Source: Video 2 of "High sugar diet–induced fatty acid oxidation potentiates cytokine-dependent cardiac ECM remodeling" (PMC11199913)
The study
The authors rear adult Drosophila on a normal diet (0.15 M sucrose) or a high sugar diet (1 M sucrose) and study how diet affects the heart, the extracellular matrix around it, and signalling between the organs involved.

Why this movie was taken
It is one of a pair of heart recordings used to compare the two diets; the other, Video 1, shows the normal diet. This fly is wild type (Ore R): normal diet for 2 days after eclosion, then high sugar diet; analyses in the study used 20-day-old females. The preparation is semi-intact, with neighbouring pericardial cells and fat tissue removed to expose the cardiac tube. The second heart chamber is filmed in bright-field with a 20x water immersion lens; there is no fluorescent marker. One small greyscale panel sits in a black frame, with no labels, clock or scale bar. Captured at 100 frames per second for 10 s; the file has only 300 frames, so it was probably resampled to about 30 per second (not stated).

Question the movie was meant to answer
How do the walls of the heart tube move over time in a fly on this diet, and what are the rate and rhythm of the beat?

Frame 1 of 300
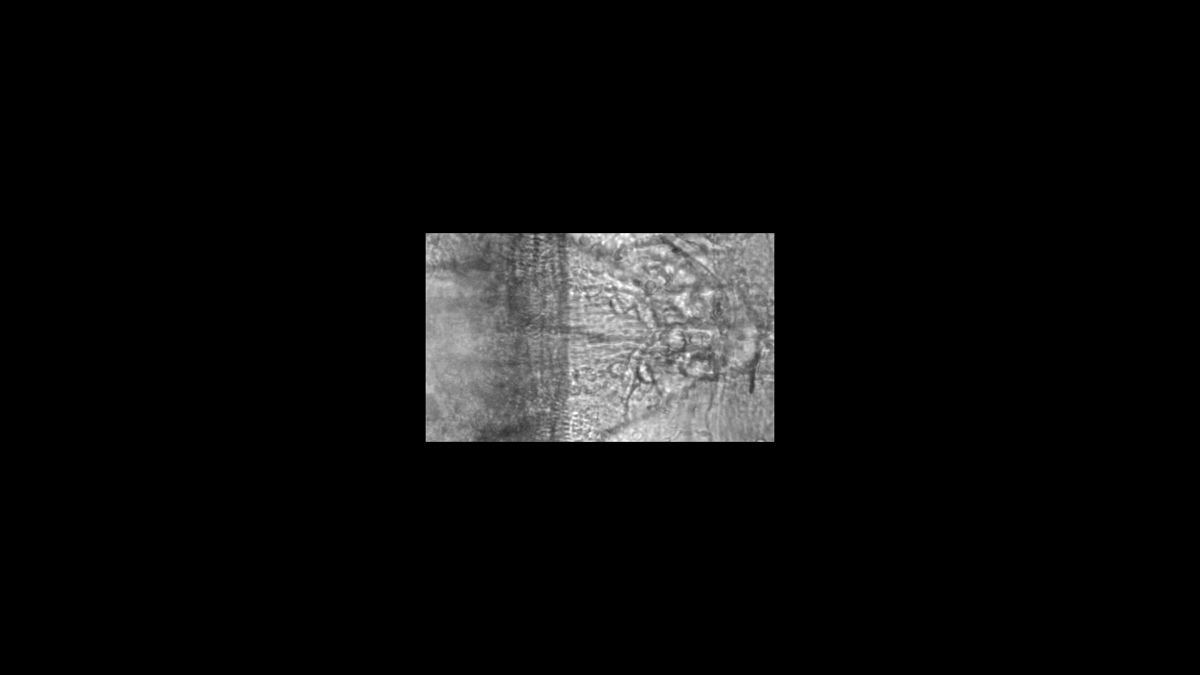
The adult fly heart is a muscular tube along the dorsal midline of the abdomen, built from paired cardiomyocytes enclosing a lumen. Its beat is myogenic: calcium-triggered shortening of mainly circular myofibrils narrows the tube and drives hemolymph along it. On relaxation, the elastic wall, the surrounding extracellular matrix and the alary muscles that suspend it help the tube widen and refill. Ventral longitudinal muscle fibres also cover its lower surface (PMC10744189).

Here the tube most likely runs along the long dimension of the field. Fine fibres run lengthwise and converge toward one end of the chamber, as ventral longitudinal muscle would. The dense band with repeated striations that crosses them at a right angle is probably pigmented body wall with its own muscle, lying behind the heart. The lateral walls of the tube are soft and hard to place at this moment. Branched tubes that look like tracheae and rounded cells remain among the fibres after dissection.

The experiment asks whether this high-sugar heart contracts and refills fully and regularly. In another study, 1 M sucrose raised arrhythmia and the collagen-like protein Pericardin by three weeks, whereas weaker contraction was clear only in older flies (PMC3542070). Matrix composition cannot be read in unlabelled bright-field. The tissue looks intact, yet one frame cannot say whether it is in systole or diastole.

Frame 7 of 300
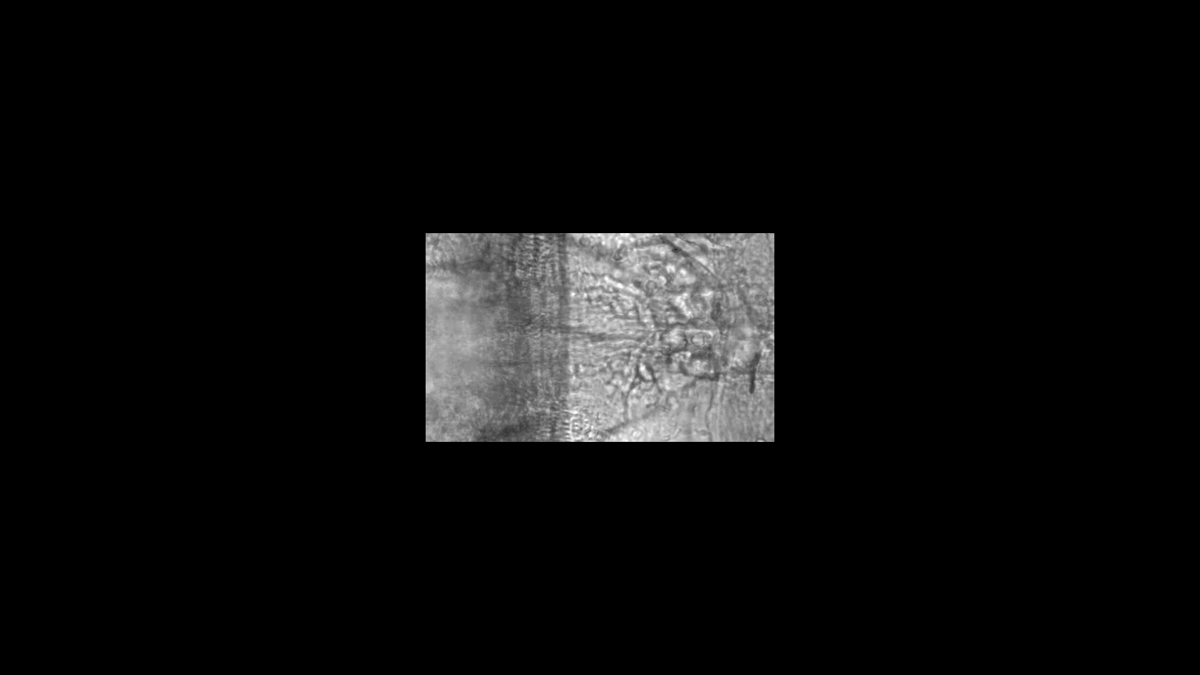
The heart leaves a rest phase and begins a contraction. The walls stay nearly still through frame 6. In the last frame step, about 30 ms if playback is real time, the lateral wall that can be followed near the band moves inward by roughly a quarter of the distance between the fibre fan's resting edge and its centre-line neighbours, and the opposite side starts inward too. So abrupt a start after diastole suits a calcium-triggered twitch of the circular myofibrils.

The fan of longitudinal fibres and the small cells and tubes among them change position and focus together, while tissue well outside the tube barely moves. The force therefore seems to come from the heart itself, with its attached fibres, tracheae and matrix carried along, partly in depth. Active shortening of the longitudinal fibres could add to this, but they cannot be separated here.

The margin of the dense band does not move, as expected if it belongs to the body wall. One onset gives neither rate nor rhythm.

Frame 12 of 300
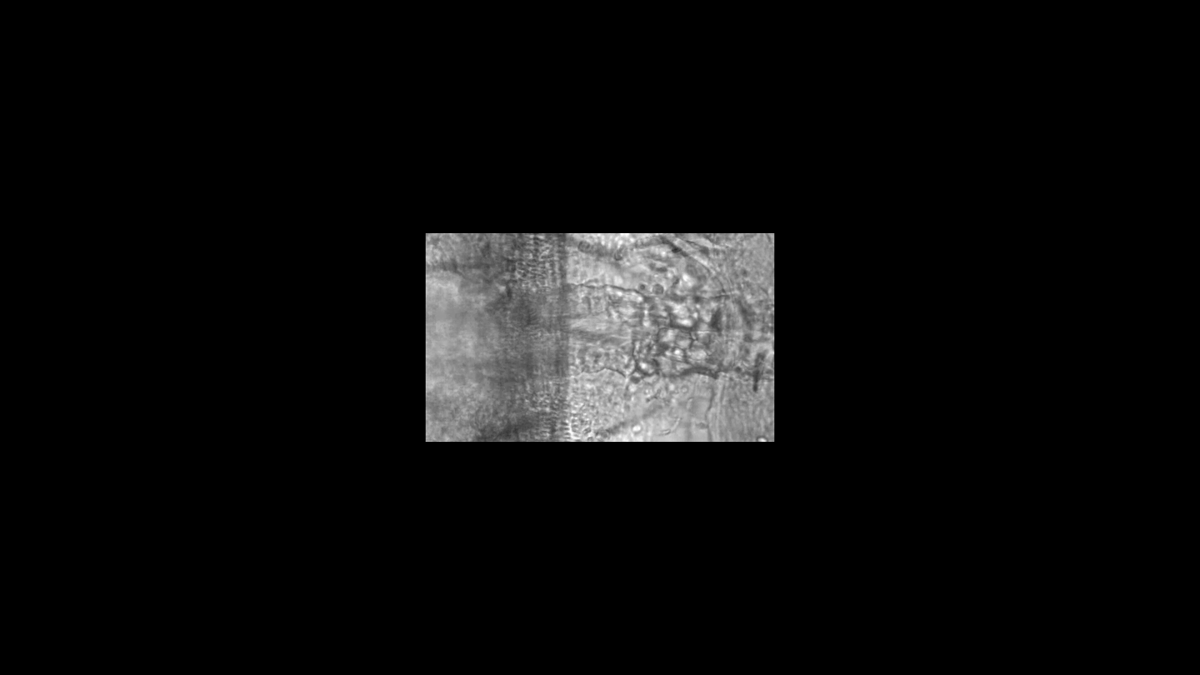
The heart completes its fast inward stroke and then keeps squeezing slowly. The clearest lateral wall covers about three quarters of its eventual path by frame 9, roughly 100 ms after rest at real-time playback, and nearly stalls at frames 10 and 11. It then draws in a little further by frame 12. The hold is therefore not quite a plateau: after the first twitch, force probably rises again or the wall continues to yield.

Two thin, wavy margins now flank the active tissue and appear to be its lateral walls. Striated and smooth background tissue shows more clearly just outside them, because the walls drew inward as the circular myofibrils shortened. The central longitudinal fibres, perhaps ventral longitudinal muscle, lose definition as the tissue shifts in depth.

Relaxation that lifts the walls into focus remains possible in principle, though the inward course of both margins argues against it. Sustained calcium activation could explain the hold, but no rhythm can be judged yet.

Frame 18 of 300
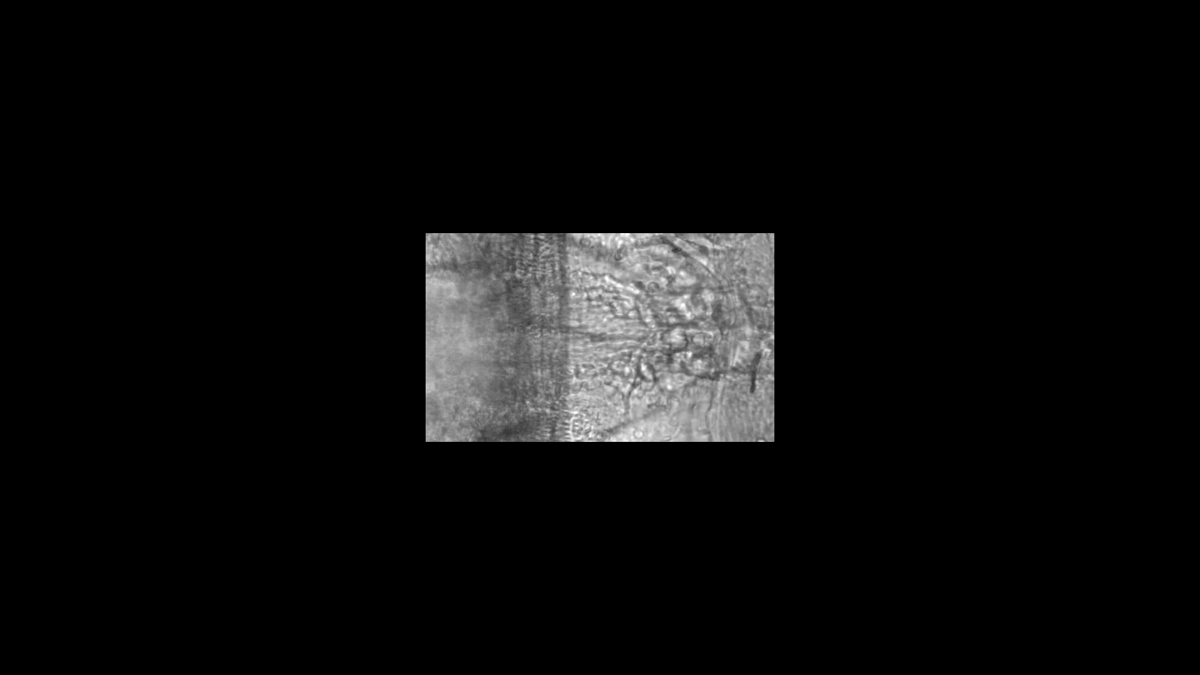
The heart is now relaxing and refilling, which completes its first contraction-relaxation cycle. The tube stays narrow through frame 14, with its tightest point near frame 13. Relaxation begins at frame 15 and is fastest through frame 17. By frame 18 the clearest wall has recovered about three quarters of its path, roughly 130 ms after relaxation began at real-time playback.

The sharp inner margins dissolve as the tissue spreads outward, covering striated muscle at both flanks that had been exposed while the tube was narrow. This supports reading frames 9 to 14 as sustained systole and makes the relaxed-wall alternative less likely. The longitudinal fibres and their fan return, much as in the opening frames, so the tissue springs back toward its starting shape.

Probably calcium is pumped back into the sarcoplasmic reticulum, cross-bridges detach, and the stretched matrix and alary muscles pull the wall open. At half height the contraction lasts about 0.27 s. Another study gives a mean systolic interval of 0.21 s in control flies on high sugar (PMC3542070), though its definition may differ, and one beat cannot show rhythm or a diet effect.

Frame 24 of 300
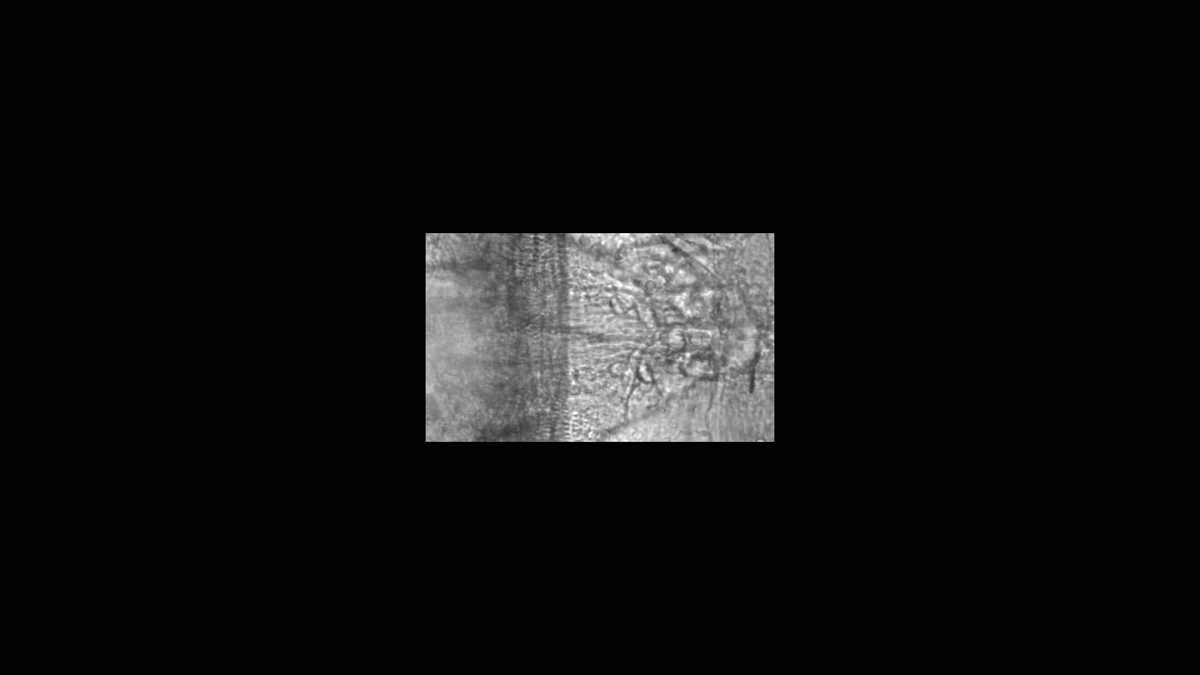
The heart has almost finished refilling and is entering diastolic rest. After the fast outward stroke the wall keeps creeping outward: it has recovered nearly nine tenths of its path by frame 20 and about 95% by frame 24. The fan of fibres and the rounded cells and tubes beside it come back to much the same arrangement as before the beat.

Relaxation therefore has a fast phase and a slow tail of at least 0.2 s at real-time playback. The tail probably reflects the last cross-bridges detaching while the viscoelastic matrix and alary suspension settle, partly in depth. Slow final filling with hemolymph could look the same. With calcium falling, the myocardium presumably waits for its pacemaker to trigger the next beat.

The return close to the starting position argues against much residual shortening after this beat, though a stiffened wall could still limit how far it opens. No second contraction has begun 17 frames after the first, so this cycle lasts more than about 0.55 s at real-time playback, below about 1.8 beats per second. Regularity still needs more beats.

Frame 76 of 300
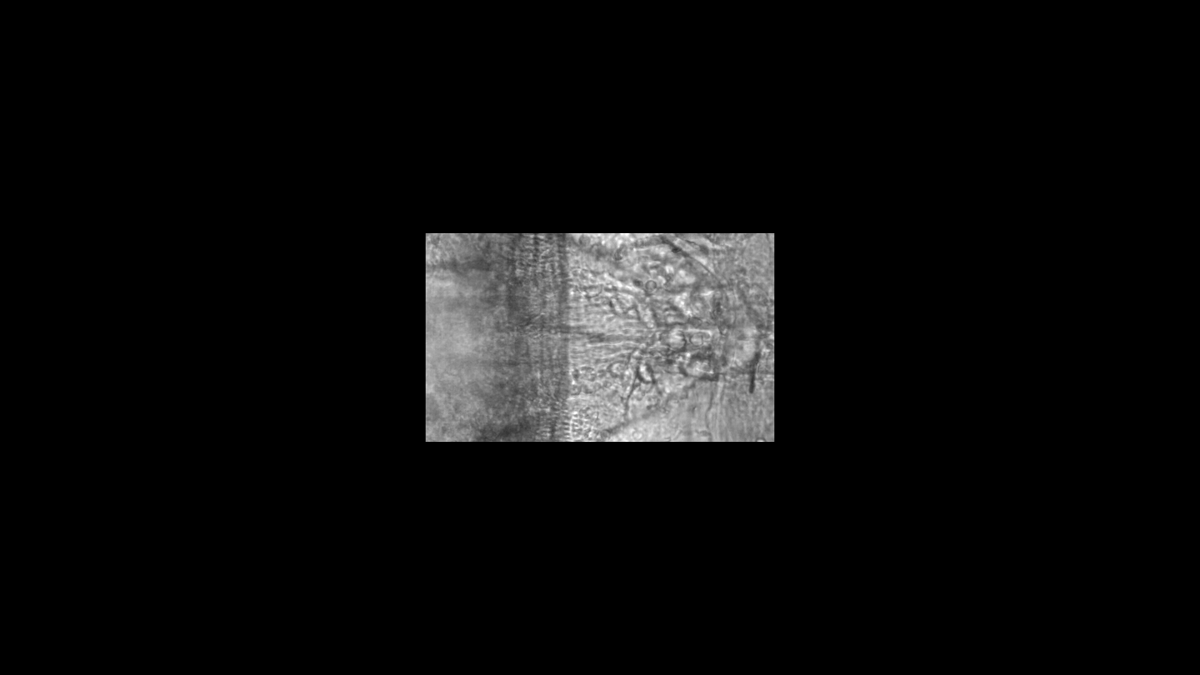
The heart makes three more contractions here: one full beat, then two short ones in quick succession. The full beat starts at frame 31, squeezes to its tightest point near frame 37 and is nearly back at rest by frame 46. Its onset comes 24 frames, about 0.8 s at real-time playback, after the first.

The close pair follows. The walls are at rest at frame 54, draw in from frame 55 and are already reopening by frame 59. By frame 64 they have recovered most of their path, just short of full rest, when a second contraction starts at frame 65. The onsets are about 0.33 s apart, so the rhythm is uneven. Both members are brief, about 4 to 5 frames at half height against 8 for the full beats. The clearest wall travels only about four fifths as far, stopping near the level where a full beat pauses before its further squeeze.

Probably the heart was re-excited early, cutting refilling slightly short. A full beat may itself need a second excitation before the first fades, which would explain both the brevity and the shallow stroke, but wall motion cannot show this. By frame 76 the tissue is close to its resting state again, so no lasting contracture has developed.

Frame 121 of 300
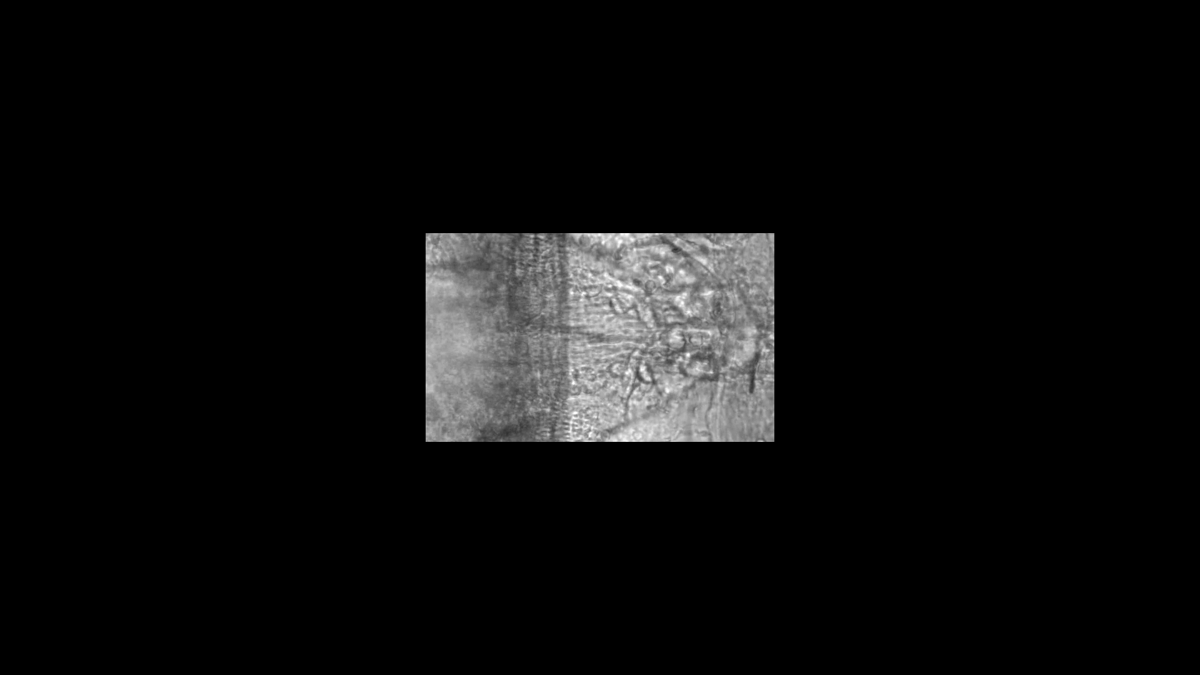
The heart makes two complete single beats in this interval, so close pairing is not its constant pattern. The first starts at frame 82, is tightest near frame 87 and has largely reopened by frame 93. The second starts at frame 104, is tightest at frames 109 and 110, is about half reopened by 112 and close to its resting shape by 116. Their onsets are about 0.75 s apart at real-time playback, and each lasts close to 0.27 s at half height, like the first beat. The beat after the close pair came 17 frames after the second member, sooner than the usual interval, so no long compensatory pause followed it.

The same two wavy margins draw in each time, and the rounded cells between them bunch up and spring back with the wall, so they are probably attached to the heart or its matrix rather than loose debris. Single beats reach nearly the same depth and recoil to nearly the same rest. The unevenness so far therefore lies in when the heart is excited and how long it stays contracted, probably pacemaker firing or calcium recovery, rather than in a failing wall. Its link to diet remains untested.

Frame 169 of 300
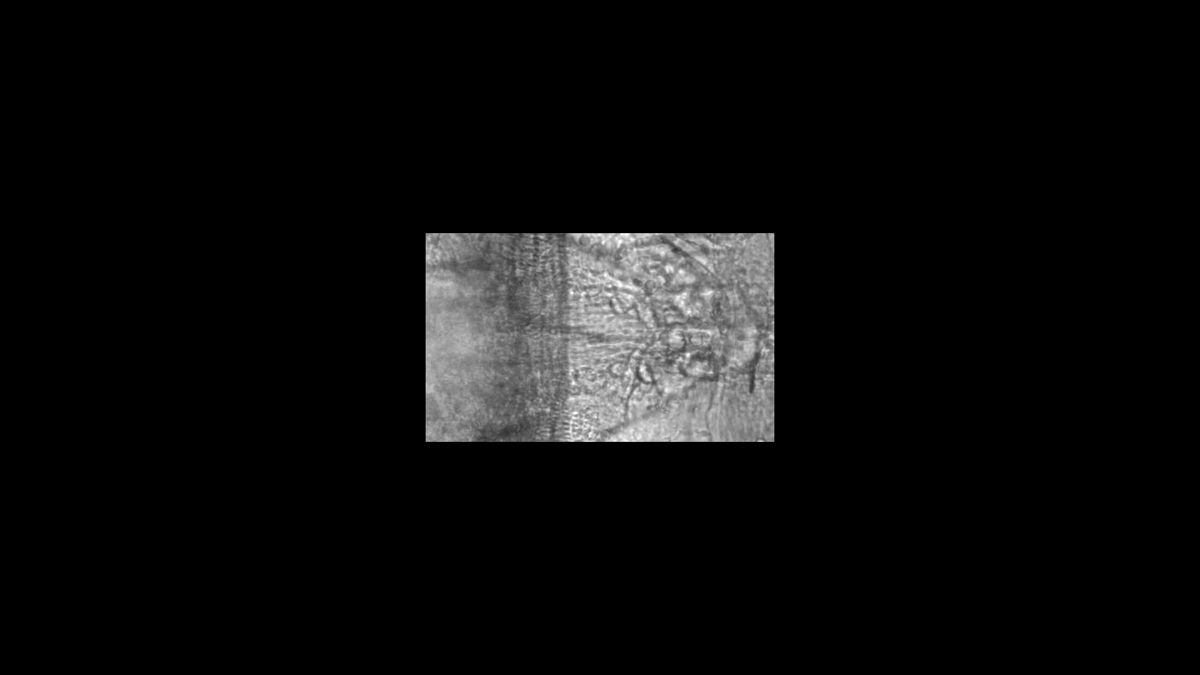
The heart performs two more full beats, at frames 127 and 151, and returns each time to the resting shape it had at frame 121. With the beat at 104, the onsets fall about 23 to 24 frames apart, close to 0.8 s at real-time playback, so the rhythm is now regular. Both systoles last about 0.3 s at half height.

The beat at 127 is not quite smooth. The walls reach the usual first stop at about frame 130, ease outward very slightly at 131, then tighten further by 133. The beat at 151 passes through that level with little pause. Contraction therefore seems to build in two steps, as if a second excitation or calcium release follows the first, though passive yielding of the wall could also delay the final squeeze.

During shortening, two small rounded cells beside one wall shift a little over half as far as that wall, mostly along the tube, and are left just outside it. They are probably held by surrounding matrix, unlike the cells bunched between the walls, so my suggestion of attachment to the heart does not apply equally to all of them.

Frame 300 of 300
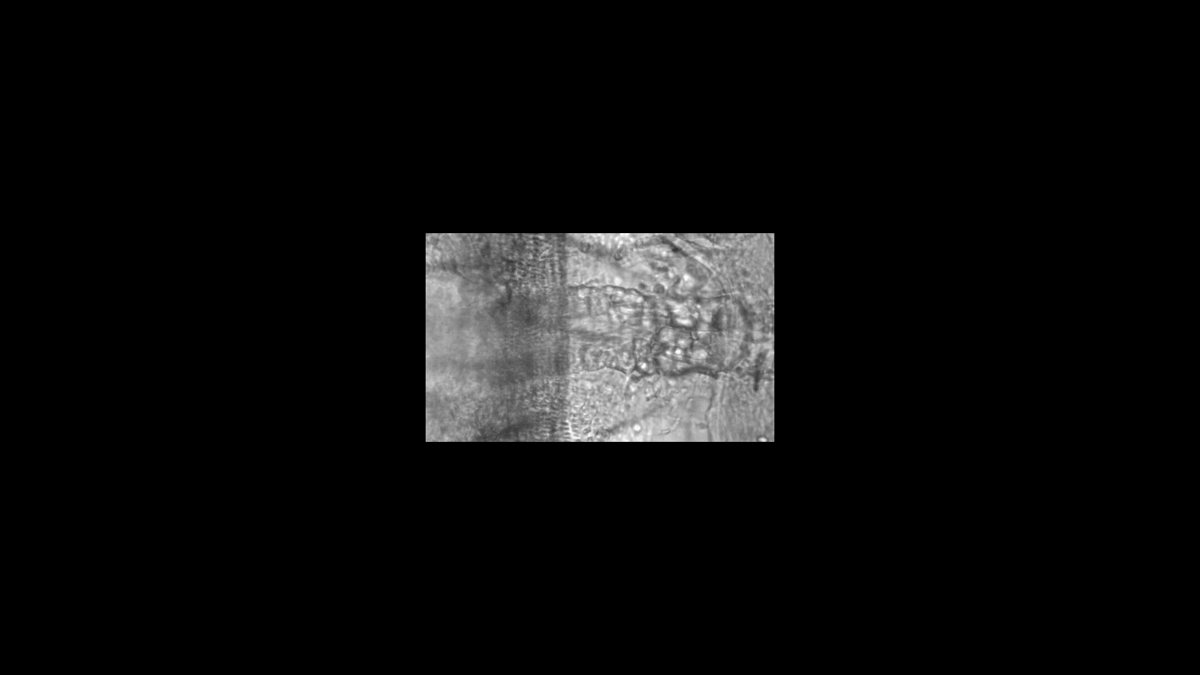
The heart begins seven more contractions in this stretch, and their timing becomes uneven again. Full single beats start at frames 173 and 196, still about 0.8 s apart. The beat at frame 220 is split: its walls draw in by 222, relax a little over a third of the way by 225, then tighten again by 227 before opening. A second close pair follows at frames 245 and 255, about 0.35 s apart, with both members brief and shallow like the first pair. A full beat at 272 and a last one at 295 complete the series.

These forms look like a continuum. The peaks of the split beat and of the pair members stop at the level where full beats begin their further squeeze. One explanation is that a second excitation arrives at a varying delay: early enough, it fuses into one long systole; later, it leaves a notch; later still, a separate short beat. Wall motion alone cannot prove this.

The last systole covers most of its path within 0.1 s and is still tight at frame 300, so its relaxation is not recorded. The nearly unchanged resting shape between beats argues against progressive contracture, and probably means matrix and alary recoil still reset the tube. I count 15 contractions over the recording. The uneven timing cannot be assigned to high sugar from this fly alone.

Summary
The adult fly heart is a muscular tube whose cardiomyocytes contract in response to their own pacemaker activity, then are reopened by recoil, probably of the wall, matrix and alary muscles. Times assume real-time playback over 10 s. In a full beat the walls cover about three quarters of their path within 0.1 s, nearly stall, then squeeze further to a peak about 0.2 s after onset (frames 7–13). Contraction lasts about 0.27 s at half height. Reopening is fast at first, then ends in a slow tail.

Fifteen contractions begin. Most are single beats about 23 frames (0.75–0.8 s) apart. Close pairs start at frames 55 and 65, and again at 245 and 255. The beat at frame 220 partly relaxes near 225, then tightens again; the beat at 127 shows a slighter hesitation. The tissue returns to nearly the same resting shape throughout (frames 1, 24 and 121), and the last systole is cut off at frame 300.

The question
The movie answers this clearly for rhythm in this fly. The walls move in quickly, hold while tightening, then relax, as frames 1, 12 and 24 show for one cycle. The rate is about 1.5 contractions per second overall, or 1.3 during the regular stretch from frame 82 to 220. The rhythm is mostly regular, interrupted by two close pairs (about 0.35 s between onsets) and one notched beat. The spread of intervals is about 0.2 of their median.

Video 1, the normal-diet wild-type fly, beats faster and far more evenly: about 1.95 per second, systoles of 0.17 s, and an interval spread near 0.01. Two other normal-diet recordings from the paper (Videos 3 and 6) are also regular, while two other high-sugar ones (Videos 4 and 7, a driver-line background) show pairs and notched or prolonged systoles. That agrees with published sugar-induced arrhythmia (PMC3542070), but three chosen recordings per diet illustrate the difference rather than test it. Near the body-wall band the tube seems to narrow by very roughly 30%; the resting walls are soft and tissue shifts in depth, so this is not a reliable fractional shortening.

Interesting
1. Both members of each pair are short, about 4–5 frames against 8–9 for single beats, and the clearest wall moves only four fifths as far. They stop where full beats pause before squeezing further, and they last about as long as the beats in Video 1. This revises my simple early-beat idea: the long systoles may fuse two excitations, with the notched beat as an intermediate. The timing and stroke are clear; the mechanism is a guess. Simultaneous intracellular recording and calcium imaging at the original frame rate would test it.

2. Relaxation ends in a slow tail after most beats. This could reflect slow calcium removal, viscoelastic matrix or hemolymph filling. I am confident of the tail, not its cause; a short tail also appears in Video 1, so it need not come from the diet. Calcium imaging, followed by collagen or Pericardin knockdown and passive stretch tests, could separate these.

3. Rounded bodies bunch between the walls in systole (frames 12 and 300), near a curved outline at one end of the visible tube. They might be vesicle-filled valve cells, since adult hearts have three two-celled valves, or attached cells outside the lumen. Larval valve cells are round in diastole and elongate in systole (PMC11925464), which these bodies do not plainly do. Confidence is low. A valve-cell reporter with optical sectioning would decide.

